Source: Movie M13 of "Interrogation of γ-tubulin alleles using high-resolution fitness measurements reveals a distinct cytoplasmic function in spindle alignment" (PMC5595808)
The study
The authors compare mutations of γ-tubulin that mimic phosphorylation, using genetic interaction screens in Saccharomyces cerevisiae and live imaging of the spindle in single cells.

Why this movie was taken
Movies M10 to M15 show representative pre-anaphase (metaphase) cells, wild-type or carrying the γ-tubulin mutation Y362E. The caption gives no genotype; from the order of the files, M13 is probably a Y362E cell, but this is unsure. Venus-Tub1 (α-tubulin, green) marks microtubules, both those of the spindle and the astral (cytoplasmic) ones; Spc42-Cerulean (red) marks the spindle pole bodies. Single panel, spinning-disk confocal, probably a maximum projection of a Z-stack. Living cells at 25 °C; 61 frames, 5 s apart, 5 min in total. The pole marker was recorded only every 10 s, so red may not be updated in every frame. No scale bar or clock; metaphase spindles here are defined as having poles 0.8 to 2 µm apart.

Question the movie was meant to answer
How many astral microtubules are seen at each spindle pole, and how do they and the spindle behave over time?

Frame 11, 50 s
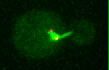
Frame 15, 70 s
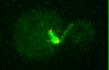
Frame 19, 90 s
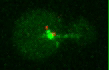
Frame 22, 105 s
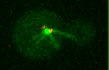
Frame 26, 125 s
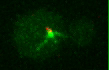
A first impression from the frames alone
A burst raises the visible astral array from about one clear arm to at least four in roughly 20 s. Seen: one dominant bud arm at 85 s; by 105 s two mother-side arms and a neck-flank arm are visible as well, fanning out from the tubulin mass, and most are gone or reduced by 125-135 s. Known: yeast poles usually carry only a few astral microtubules. Inference: it could be clustered nucleation, splaying of a bundle into single microtubules, or rotation of the spindle bringing arms into view. Splaying is supported by the arms' low brightness and by the bud arm's earlier loss of intensity, but the bases cannot be assigned to a pole.

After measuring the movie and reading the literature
Mutant yeast spindle briefly shows four astral microtubules
In one yeast cell, probably carrying altered gamma-tubulin, the number of visible astral arms rises from one to four in about 15-20 seconds while the spindle moves; about four arms had also been visible at 15 seconds, the paper already reports such extra microtubules, and the cause of the rise is untested.

What cannot be tested comes first: the claim that arms were hidden before 85 s, or newly nucleated, needs Z-stacks that are not available. One event in one cell was counted.

Budding yeast metaphase spindles usually carry one or two astral microtubules; Y362E spindles average about 2.6. The first reader saw M13 go from one arm to at least four in about 20 s and leaned towards splaying of a bundle.

The rise is real. At 85 s only the bud arm is clear; at 90 s an arm appears beside the neck; at 100-105 s two mother-side arms make four. Signal exceeds a blank-cytoplasm null, and no frames repeat. But four arms last only two frames, one mother arm persists to about 150 s, and the cell already had about four arms at 15 s and three at 30-45 s. Figure 5a draws what appears to be this cell with four astral microtubules. This is a return to a multi-arm state.

Splaying of the bud arm is disfavoured. Its bleach-corrected sum is the same before (2988) and during (3013) the episode, while 4286 units appear in other arms, and its dimming was over by 70 s. Loss of one microtubule from it at 60-70 s, reappearing later, is not excluded.

Between revealing and nucleation the movie does not decide. For revealing: pole separation falls from 0.93 um at 70 s to 0.28 um at 120 s, core signal falls as arm signal rises with no jump in their sum, and pivoting is known in wild type. Against it: equally short separations at 120-170 s and 260-300 s go with few arms, and four arms appeared at 15 s when separation was near 10.6 px. Clipping and maximum projection weaken the sum. The neck-flank arm gains 0.42 um in 10 s, a few times one published mean growth rate, but partly because the pole moved. I withdraw my earlier tenfold figure, which used a stale pole position. I give revealing and fanning about 50%, new growth about 40%.

The neck-flank tip stays near the cortex as the spindle moves away, compatible with the pushing model of Fig. 5e; cause is not shown.

Multi-arm states recur in 2 of 2 other mutant movies and are not sustained in 3 of 3 wild-type movies, though the counter gives wild type 4-6 frames of three or more. The abrupt rise recurs in 0 of 5. The paper reports the extra microtubules and mother-side excess; only the timing in one cell is left.

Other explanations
1. New nucleation or growth (about 40%). For: resolvable arm signal roughly doubles; Y362E has more astral microtubules on average; tip rates are not prohibitive once the stale pole marker is allowed for. Against: core plus arms do not rise, a weak test.
2. Splaying of the bud arm, the first reader's hint (about 7%). Against: its summed signal is 2988 before and 3013 during, while 4286 units appear elsewhere; its dimming was over by 70 s. For: the sum fell from 4657 to 2840 between 60 and 70 s, so one microtubule could have left it then and reappeared about 20 s later; at 105 s it is about 14% below the earlier mean.
3. Noise, compression or display artefact (<3%). Against: arms exceed the null and move continuously over frames.
Spindle shortening itself: tilt is favoured over true pole approach because separation recovers to about 9 px at 210-230 s, but without Z neither is shown.

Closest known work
Nearest: PMC5595808 (source, opened): very probably the same cell and the same extra astral microtubules; what is left as new is only the timing of one rise in one cell. PMC3983083 (opened): astral microtubules pivot around the poles in wild type (about 27 deg^2/s at the daughter pole); same kind of motion, but no multi-arm episode in the parts read. PMC2958848 (passages): beta-tubulin S172E gives 21.2 against 8.9 new cytoplasmic microtubules in 15 min, and growth rates; another mutation and marker. PMC3088709 (passages): other Tub4 phospho-mimics have longer cytoplasmic microtubules; no Y362 passage found. PMC6158006 and PMC7470843: search results only.

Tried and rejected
First angular-peak counter over-counted noise in dim wild-type movies; only its angular plot and signal sums were used. The persistent-ray counter still over-counts M13 by up to about three arms, so arm numbers come from the images. My earlier claim of 0.4 um in 5 s (about tenfold published growth) was withdrawn: it used a stale pole position. Tilt as a sufficient cause was rejected, since small separation also occurs with few arms. The mother-arm tip tracker gave an outlier at 80 s (26.5 px) and lost the arm from 110 s; the mother rate is from hand-read positions. Arm bases could not be assigned to a pole.

